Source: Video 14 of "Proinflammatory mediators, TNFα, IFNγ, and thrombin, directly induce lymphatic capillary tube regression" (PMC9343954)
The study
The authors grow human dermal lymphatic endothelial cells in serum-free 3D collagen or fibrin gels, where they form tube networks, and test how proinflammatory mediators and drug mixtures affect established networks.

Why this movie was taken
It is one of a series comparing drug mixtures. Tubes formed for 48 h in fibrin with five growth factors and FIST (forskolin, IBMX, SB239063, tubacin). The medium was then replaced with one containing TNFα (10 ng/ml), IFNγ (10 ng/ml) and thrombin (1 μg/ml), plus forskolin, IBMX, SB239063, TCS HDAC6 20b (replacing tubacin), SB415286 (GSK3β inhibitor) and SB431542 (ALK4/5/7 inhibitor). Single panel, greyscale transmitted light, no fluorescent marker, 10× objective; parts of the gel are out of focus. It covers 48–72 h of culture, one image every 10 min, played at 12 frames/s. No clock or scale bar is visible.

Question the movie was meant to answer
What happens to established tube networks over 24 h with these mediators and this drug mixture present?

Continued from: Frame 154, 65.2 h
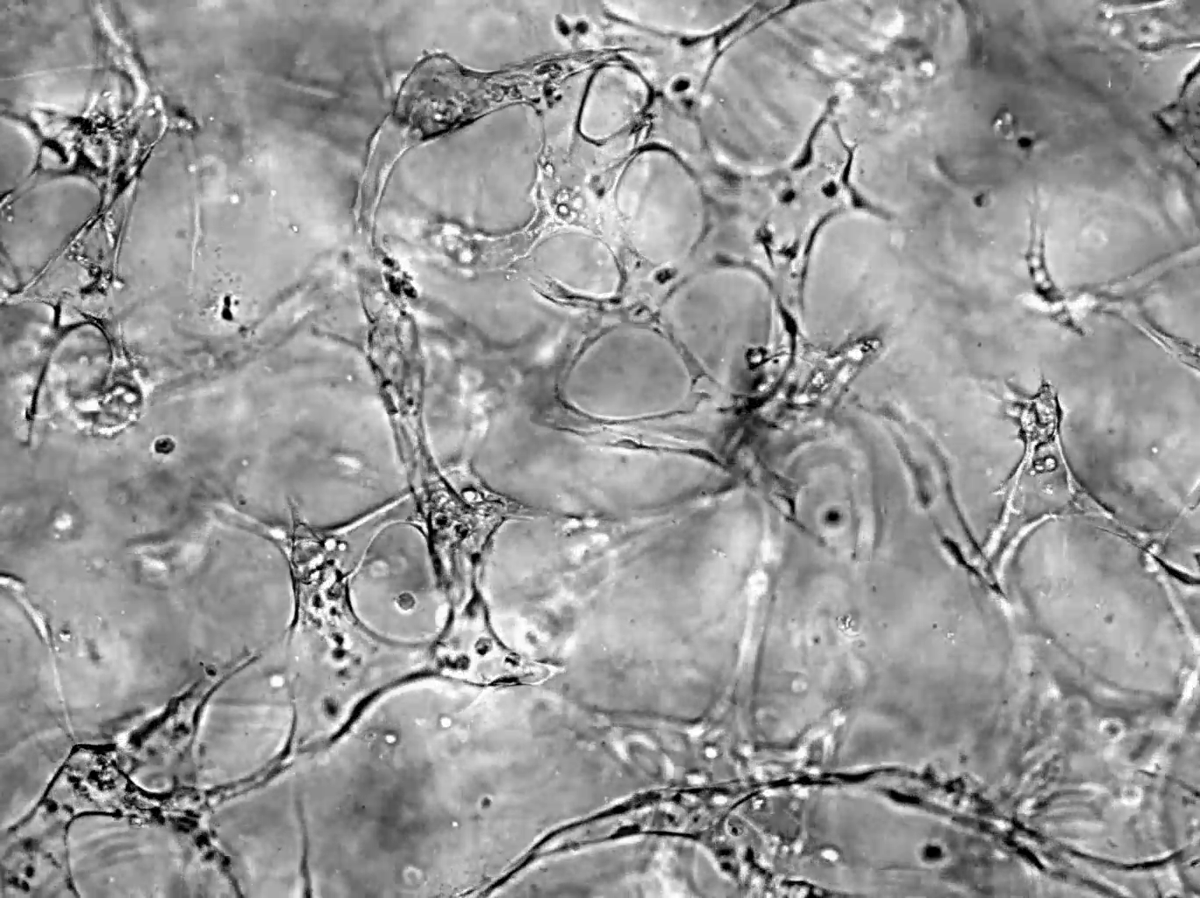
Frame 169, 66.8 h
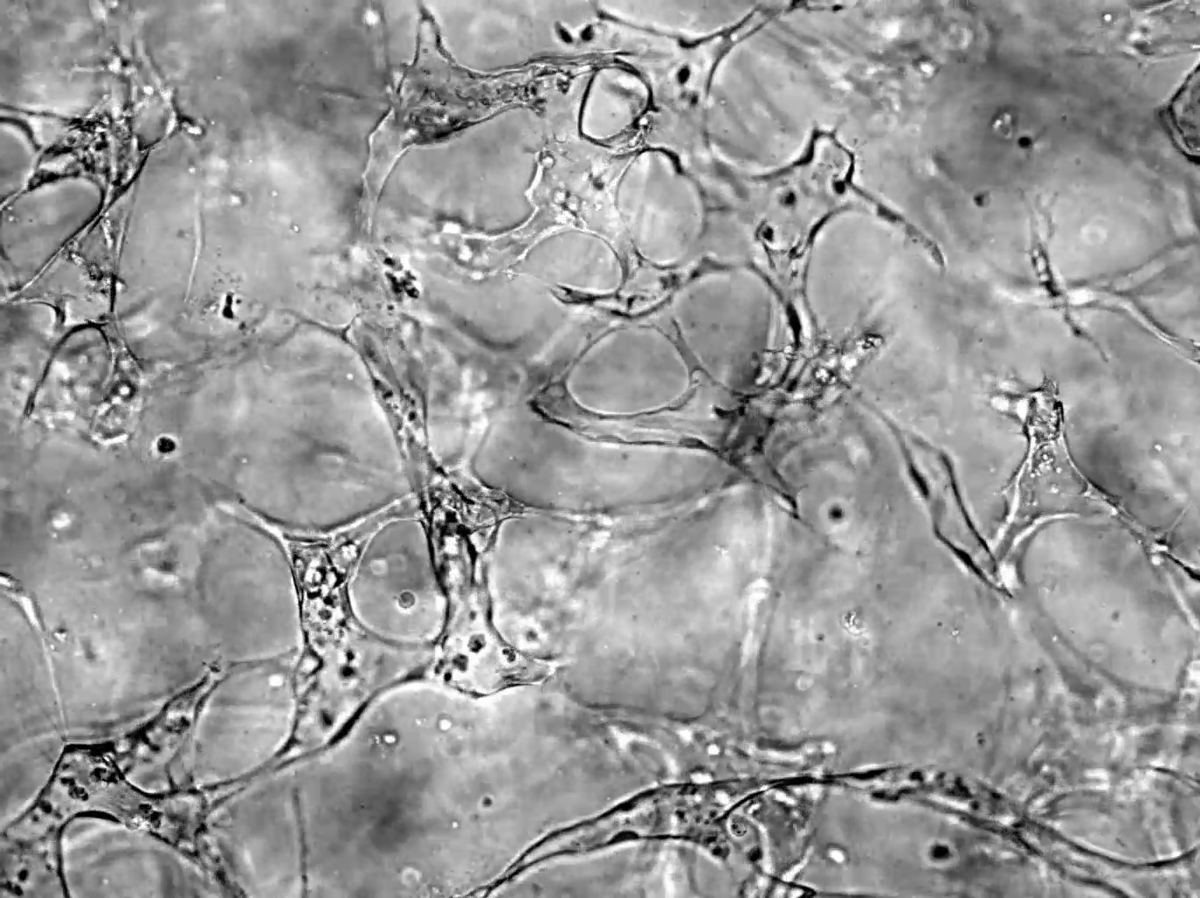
The network redistributes its cells around existing openings nearly nineteen hours in, again without collective contraction. At the upper-right node, a side process more than doubles its length between 65.2 and 66.5 h and then holds, while the two upper prongs become joined by a smooth, concave edge. The pale sheet beneath the central ring likewise gathers into a thick, pointed corner, broadening the ring's left flank. Both probably reflect protrusion and new adhesion, with tension then shaping the margins.

The bridge between the sheet-like cell and left-central cord becomes fainter where it meets the cord, whose upper end now tapers toward a side process reaching out into the fibrin. It may be weakening, though focus contributes; meanwhile, the sheet-like cell raises a new spike. The broken strand above the ring shortens and thickens, leaving its opening unsealed.

In the node below the left-central cord, a clear, round body is large at 65.5 h, shrinks and is gone by about 66.2 h, while dark bodies beside it stay visible. That favours a transient vacuole over progressive injury. GSK3 inhibitors increase macropinocytosis in other cells (PMC11139033), so the mixture itself could contribute. Dark inclusions elsewhere keep early stress possible. The long lower segment holds.

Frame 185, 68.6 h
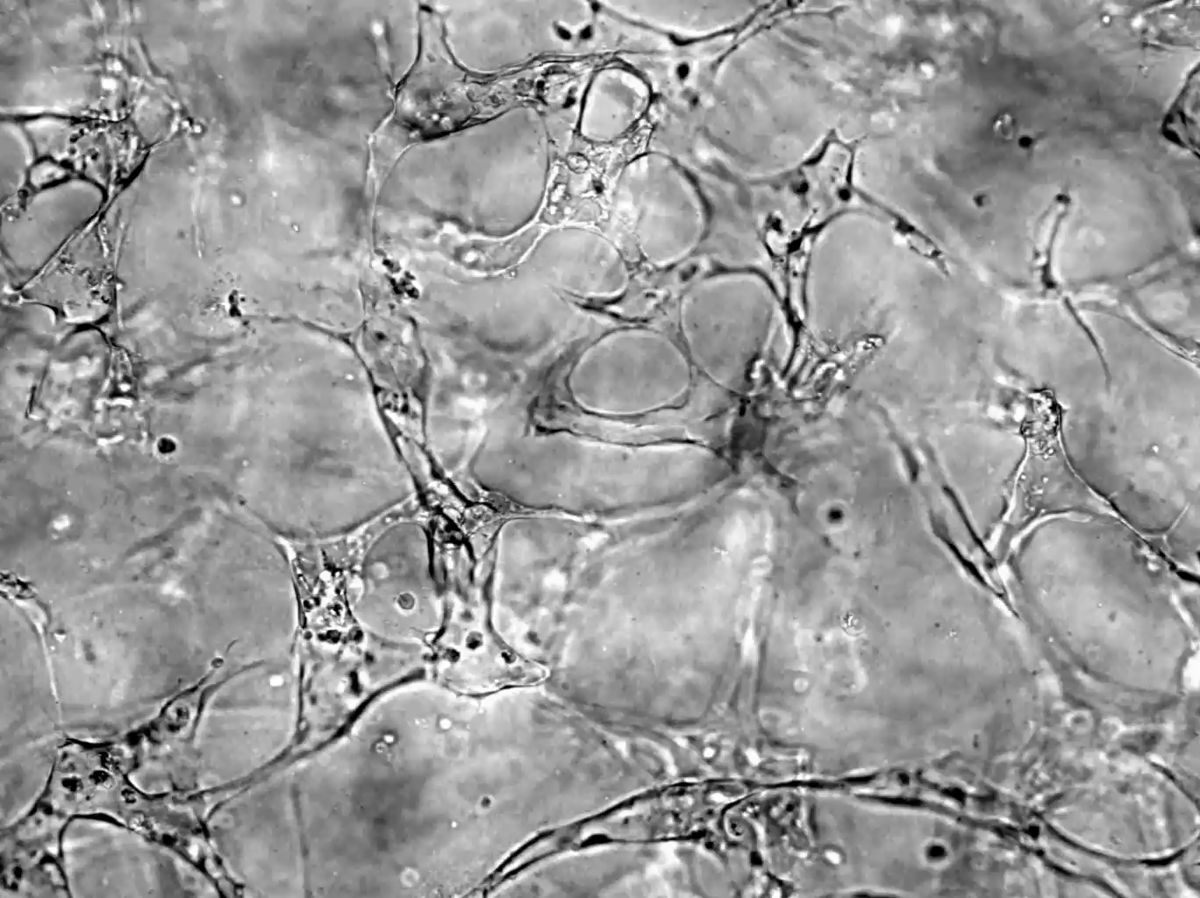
The network still holds under tension twenty and a half hours in, while its cells redistribute their protrusions. The left-central cord's side process grows steadily through the fibrin until its tip reaches a dark body that has lain nearby since 48 h, by about 68.0–68.3 h. The process is taut but the body hardly shifts, so the cell may be anchoring, contacting a dead cell, or only passing it in depth.

The isolated right-hand cell also redistributes its processes: after 67.4 h its fine upper branches merge and draw back into a blunt arm, capped by a dark knob from about 68.3 h, while its lower tail becomes one smooth, longer process. Actomyosin is probably retracting one end while actin and microtubules support the other; the body does not fragment.

The bridge from the sheet-like cell now runs clearly into the upper end of the left-central cord, so its fading at 66.8 h was probably focus rather than weakening. The right-hand strand loses its side bulge and straightens, as if pulled lengthwise. The spike below the central junction withdraws.

Rounded bodies are distinct again in the junction above the ring, so they come and go or shift in focus; vacuoles remain likely, early stress possible. The far-left cord's rounded end loses its outline, perhaps through focus. The long lower segment holds.

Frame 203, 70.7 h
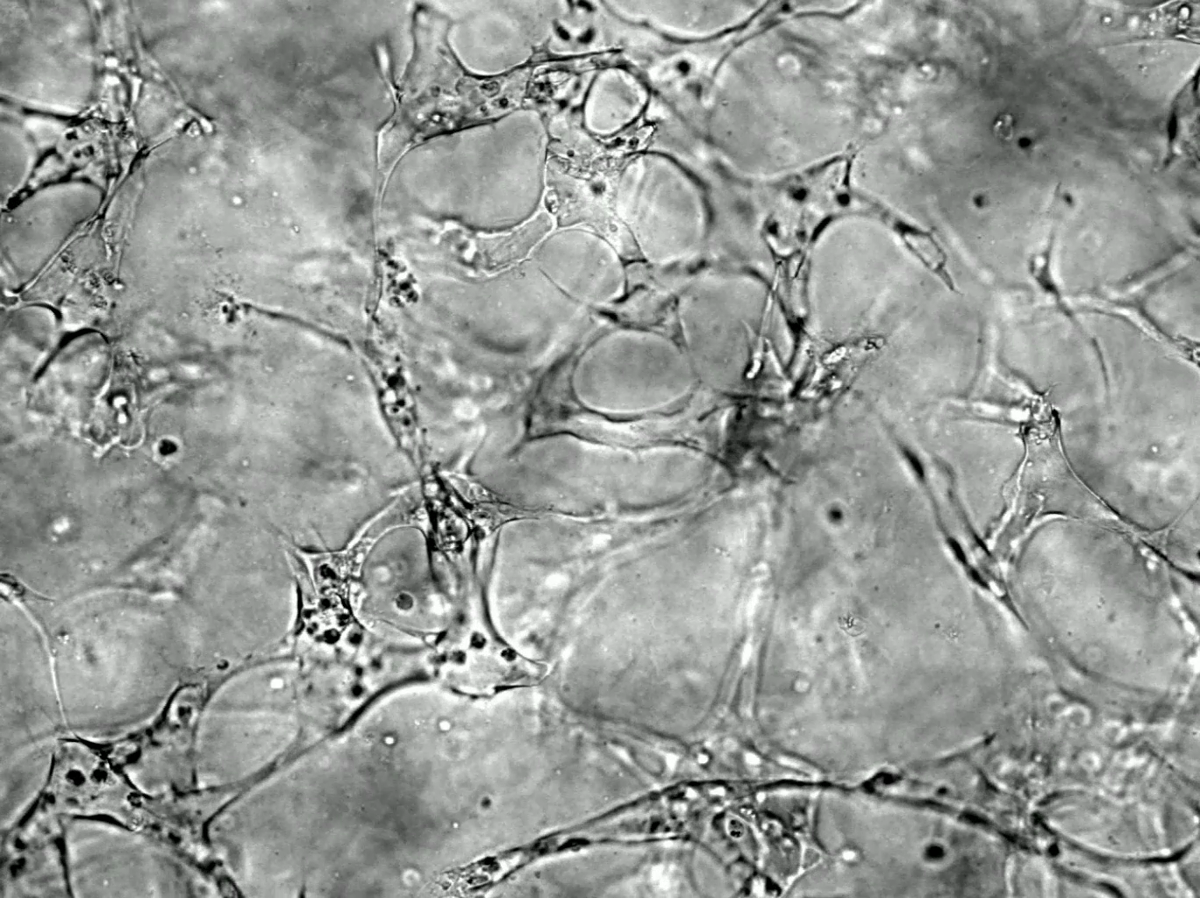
The network remains connected more than twenty-two hours in, but one cord is visibly thinning under load. The left-central cord's upper part loses its broad right flank between about 69.3 and 70.0 h, becoming a slender strand packed with dark, rounded inclusions. It stays joined to the bridge above and the node below. Its cells are probably drawing in lateral membrane while tension pulls along the cord. A compact cluster at its upper end dates from early in the recording, and the lower-left junction already held inclusions by 59 h, but those within the cord are newly crowded. They could be vacuoles crowded into less cytoplasm or early stress; focus affects their contrast, so injury cannot be excluded.

Protrusion continues nearby. A hair-thin, straight process grows from the broken strand above the central ring and by about 69.9 h reaches the cell opposite, closing the oval opening again by a single thread. The ring's left corner drives a pointed spur into the fibrin from about 69.6 h, consistent with a new adhesion taking up tension. The isolated right-hand cell thins its blunt upper arm and loses the knob, but does not fragment.

The long lower segment stays continuous and keeps its width toward its left end, while a thin side flap fans out from its right part from about 69 h, so the narrowing is local.

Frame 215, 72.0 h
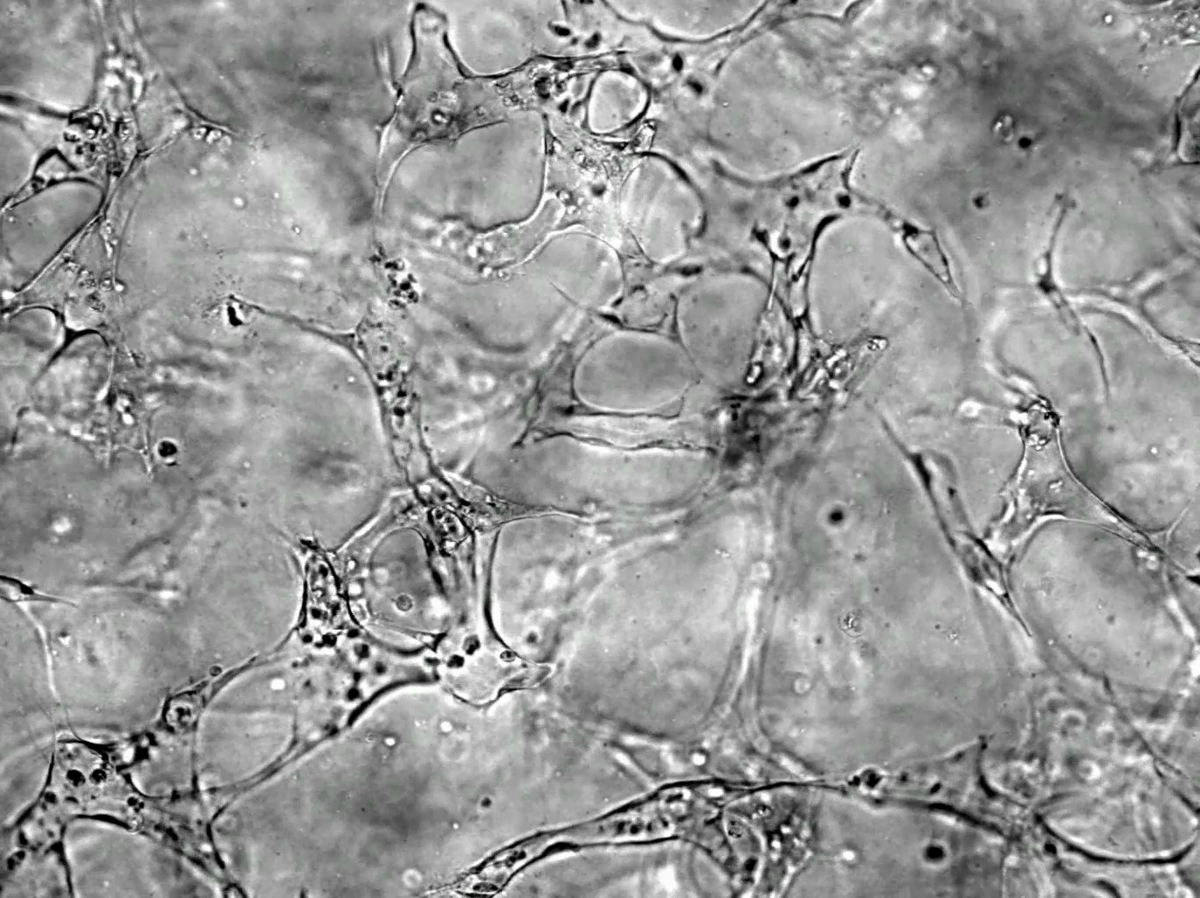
The network reaches 72 h still branched and extended, though thin contacts keep failing. The single thread that closed the oval opening above the central ring lets go of the cell opposite at about 71.1 h, leaving a fine spike, so that repair was never strengthened into a cord.

The left-central cord's link to the bridge above also fades after 70.9 h, beside a cluster of dark inclusions that has sat there since early in the recording and so does not mark a new death. The fading could be rupture under tension, extreme thinning or local injury; focus prevents a firm choice. Below it, the cord's cells spread into a broader, two-edged band, and the far-left cord's rounded end pushes out pointed processes, so protrusion and adhesion persist. The long lower segment stays wide, with its side flap still spread and inclusions along its left end.

Over 24 h, the mixture is compatible with network maintenance despite local loss and unresolved stress. In the companion movie with the same mediators and FIST, the tubes had broken into strings of dark, rounded bodies by this age; nothing like that spreads here. Because several drugs differ and each condition is one field, the comparison supports protection without showing which drug provides it.

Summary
Lymphatic endothelial cells form a network in which actomyosin tension is balanced by cell–cell junctions, fibrin adhesion and microtubule-supported processes. Free tips explored and retracted throughout, while multicellular junctions largely held their positions. From about 50 to 52 h, retracting isolated cells re-extended, which favours motility over early stress. The central ring's stretched lower wall parted at about 53.7 h and was rejoined by a thin line at 54.8 h. The link between the upper network and the left-central cord, present at 48 h, thinned to a faint strand near 56 h, was rebuilt by 57.5 h and thickened by 60.6 h. Between 57 and 62 h a cell left the lower wall of the right-hand opening, crossed the fibrin and merged into the upper margin. Another cross-link appeared by about 61.3 h. The strand above the ring broke near 64.4 h, was rejoined by a single thread at about 69.9 h and parted again by 71.1 h. Late on, the left-central cord slimmed, inclusions crowded within it and its upper link faded. The right-hand cell, isolated at first, overlaps a neighbouring strand from about 57 h, and the lower-centre cell cannot be recognized after about 59.5 h; focus prevents following its fate. Wide cords and most openings remained, so turnover reshaped the network without collective collapse.

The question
With these mediators and this mixture present, the established network stays branched and extended for 24 h, while thin links break, re-form or are lost. The frames at 48.0, 57.5, 65.2 and 72.0 h show this best: major junctions, round openings and the long lower segment persist. From 50 to 72 h, four reference marks spread through the gel move by less than 1% of the field width without converging, which argues against gross gel contraction. Companion movies make the comparison this one lacks. With FIST and the same mediators, tubes hold at first, turn granular from about 54–57 h and are largely strings of dark, rounded bodies by 62–65 h; with FIST and no mediators, a network persists. So this field is clearly better preserved than mediators with FIST alone. The credit cannot be given to one drug: a network also survives, with rather more dark bodies, in the mixture without SB431542, and it survives with K02288 added. Each condition is one field, and no drug is tested singly. Cell health is only partly answered, because the late inclusions and the fading upper link are unresolved. Lumen patency and barrier function are unseen.

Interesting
Broken contacts can rejoin near the original site, most clearly in the central ring's wall at 53.7–54.8 h. There the thin line thickened and lasted; above the ring, a thread that stayed thin failed within about an hour and a half. Residual fibres or adhesions in the fibrin may guide the ends back. I am fairly sure of the repairs, but unsure of guidance. Confocal imaging of VE-cadherin, F-actin and labelled fibrin during laser cutting would test it.

Rounded inclusions become prominent in several cords, especially after 65 h, although some date from much earlier. At least one behaves as a vacuole: it rounds up and disappears within about an hour and a half at 65–66 h. GSK3 inhibitors increase macropinocytosis in other cells (PMC11139033), so the mixture could promote such vesicles; early stress remains possible for the dark ones. Dextran uptake, lysosome and caspase reporters, and cultures with and without the GSK3 inhibitor would separate these.

By about 68 h the left-central cord sends a taut process to a dark body that has stayed nearby since 48 h, and keeps it to 72 h while the body hardly moves. The cells may be using it as an anchor, contacting a dead cell or passing it in depth. I have low confidence in contact. Confocal stacks with a viability dye, followed by cutting the process to test for recoil, would help.

